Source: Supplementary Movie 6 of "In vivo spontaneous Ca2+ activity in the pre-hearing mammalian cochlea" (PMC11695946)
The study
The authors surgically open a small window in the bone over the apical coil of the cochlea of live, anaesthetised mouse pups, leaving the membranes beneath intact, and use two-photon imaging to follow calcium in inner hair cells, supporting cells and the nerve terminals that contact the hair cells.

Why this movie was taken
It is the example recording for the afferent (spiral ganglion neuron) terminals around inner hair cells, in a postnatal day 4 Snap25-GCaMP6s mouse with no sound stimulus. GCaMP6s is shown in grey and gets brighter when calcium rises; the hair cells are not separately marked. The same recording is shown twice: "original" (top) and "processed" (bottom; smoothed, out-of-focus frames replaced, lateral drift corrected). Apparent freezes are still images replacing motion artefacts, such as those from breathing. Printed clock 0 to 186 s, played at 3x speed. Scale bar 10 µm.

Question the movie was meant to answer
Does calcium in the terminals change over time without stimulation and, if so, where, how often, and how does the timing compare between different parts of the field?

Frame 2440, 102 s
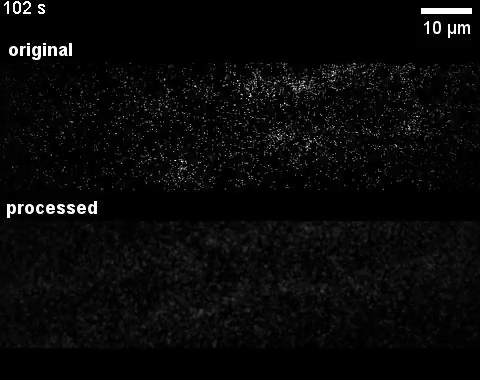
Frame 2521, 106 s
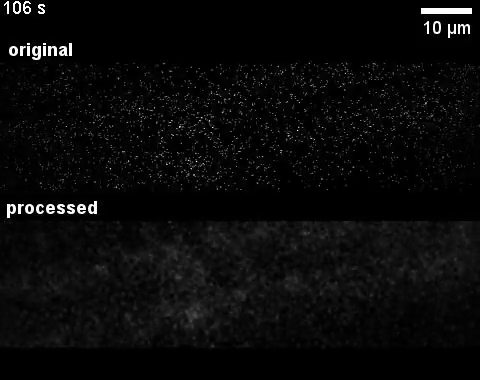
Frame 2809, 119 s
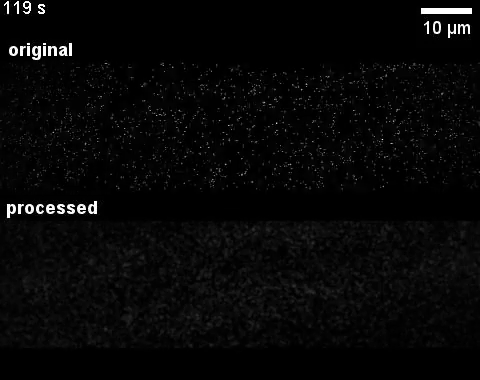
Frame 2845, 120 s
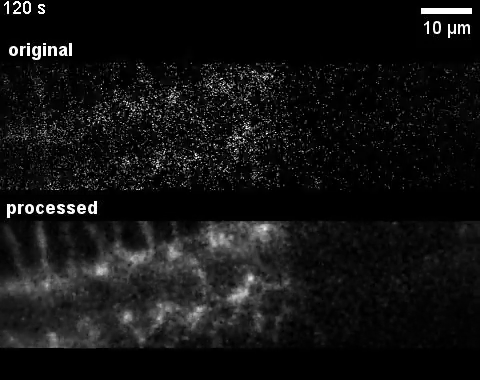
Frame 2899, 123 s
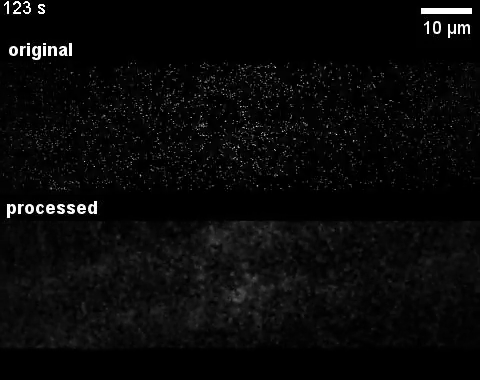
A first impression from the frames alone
A broad event stops at an abrupt, roughly one-cell-wide border across both strands. Seen at 120 s in original and processed: terminals are bright up to a straight transverse edge, while those beyond stay near background, although the same terminals responded at 4, 103 and 179 s. The edge lies at the far side of the cell that bursts alone at 70, 90 and 154 s. The next site, which fired alone at 109-113 s, is excluded. A diffusing potassium or ATP signal alone would be expected to leave a graded tail. Inference: either hair cells convert a graded depolarisation into all-or-none firing, or the border follows a supporting-cell territory, or the cells beyond were refractory after 102-113 s. The last group before the border also stays active longest, as if the drive lingered there.

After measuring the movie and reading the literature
Nerve-terminal wave stops at one hair cell's edge
In the ear of one newborn mouse, one spontaneous wave of activity in nerve endings stopped abruptly at the edge of a single hair cell's set of endings, but most other waves we could measure faded over one or more cells.

First, what went against the idea. If hair cells turned a graded drive into an all-or-none response as a rule, most spreading events should end in a one-cell step. They do not. Of 15 event ends visible in four movies, 4 had no intermediate cell; in terminals 1 of 6, the event described here. In the same field the 4 s and 179 s events fade over several cells. The cause of the stop cannot be tested here, as hair cells, supporting cells and efferents were not imaged.

What is seen is narrower and solid. At about 120 s a wave runs from the left along the terminals of six hair cells and stops. Relative to the 103 s event, which lit the whole row, signal drops from 0.54 to zero, with an 80-to-20% fall of 3.9 µm in the processed half and 4.5 µm in the original; the original's lower strand alone is noisy (11.4 µm). Each column's share of its maximum is 0.57-0.61 over the last five lit columns, then 0.07 and about zero. Resting structure beyond is unchanged, so focus is not the reason.

The border has an anatomical meaning. The last lit cell's terminals end at the same place in both solo events measured, and the excluded neighbour's begin there in both of its own. The neighbour's residual signal is what bleed-through gives in most comparisons. The border is thus the edge between two hair cells' terminals.

Two further points of the first reader change. The border group is not active unusually long; it starts about 0.5 s later and lasts about as long as others. And the far side is not wholly silent: a faint terminal-like response appears at the far right, which fits skipped cells or a second weak event.

A firing threshold, skipped or inhibited cells, a supporting-cell limit and partial refractoriness all remain open. Refractoriness alone is unlikely because lit cells had also fired at 103 s, though the farthest cells' second response at 4 s was smaller.

The paper plots this event in Fig. 6b,c: six traces respond, four do not. It reports about seven hair cells per event and skipped cells in 62% of coordinated events (Supp. Fig. 4), without discussing this border. An explant study proposed potassium reaching firing threshold. What is left as new is a border measurement in one event: real, but ordinary for this system.

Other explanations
All concern why the wave stopped; none tested directly.
1. Skipped or inhibited cells, about 30%. For: the paper reports 1-4 skipped or reduced cells in about 62% of coordinated hair-cell events and suggests efferent inhibition (Supp. Fig. 4); faint far-right response; in Movie 2, two abrupt steps are followed by responses further out. Against: no inhibition measured; four adjacent columns were silent or nearly so.
2. Supporting-cell territory, about 15%. Against: hair-cell activity outruns the wave (87 against 34 µm) with no phalangeal-cell calcium rise beyond it. Not testable here.
3. Refractoriness after 102-113 s, about 15%. For: the excluded neighbour fired at 109-113 s; the farthest columns gave smaller second responses at 4 s after firing at 0 s (0.58, 0.32). Against: lit cells had also fired at 103 s; right-hand cells fired repeatedly within about 10 s in Fig. 6b.
4. Focus loss or processing artefact, under 3%. Against: edge seen in the original and resting structure intact. The noisy 11.4 µm lower-strand value in the original is the one measurement that does not show it sharply.

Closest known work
NEAREST, opened: PMC11695946 (source). Same event plotted; limited recruitment and skipping reported in hair cells. Left as new: only the border's width and its match to one cell's edge, in one event.
PMC6077211 (opened, passages): explants; bursts in 2-8 hair cells, some 10-30 µm beyond a supporting-cell signal; potassium to firing threshold proposed. No terminal border measured in passages read.
PMC7015667 (opened, passages): spatially restricted joint activation via P2RY1; efferents may limit cells per event.
PMC13237392 (opened, passages): review; mechanism of long-range spread unknown.
PMC7618385 (opened, passages): anaesthetic comparison; no border in passages read.
PMC7316811 (abstract only): hair-cell coupling after maturation.

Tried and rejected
General all-or-none ending: rejected, 11 of 15 ends have intermediate cells; my earlier claim that one-cell steps are common in two hair-cell movies is withdrawn, since Movie 1 has 0 of 3. 'About seven hair cells' corrected to six, as in Fig. 6b. 'Active longest': late onset, ordinary duration. Focus loss: rejected. Graded tail in averaged original pixels: none past about 330 px. Decline toward the border from the 103 s ratio (0.98 to 0.60): not claimed, because with each cell's own maximum the last five columns are flat. Limits of a check: hand-placed columns, 50% and 15% cut-offs, display intensities, and few events.

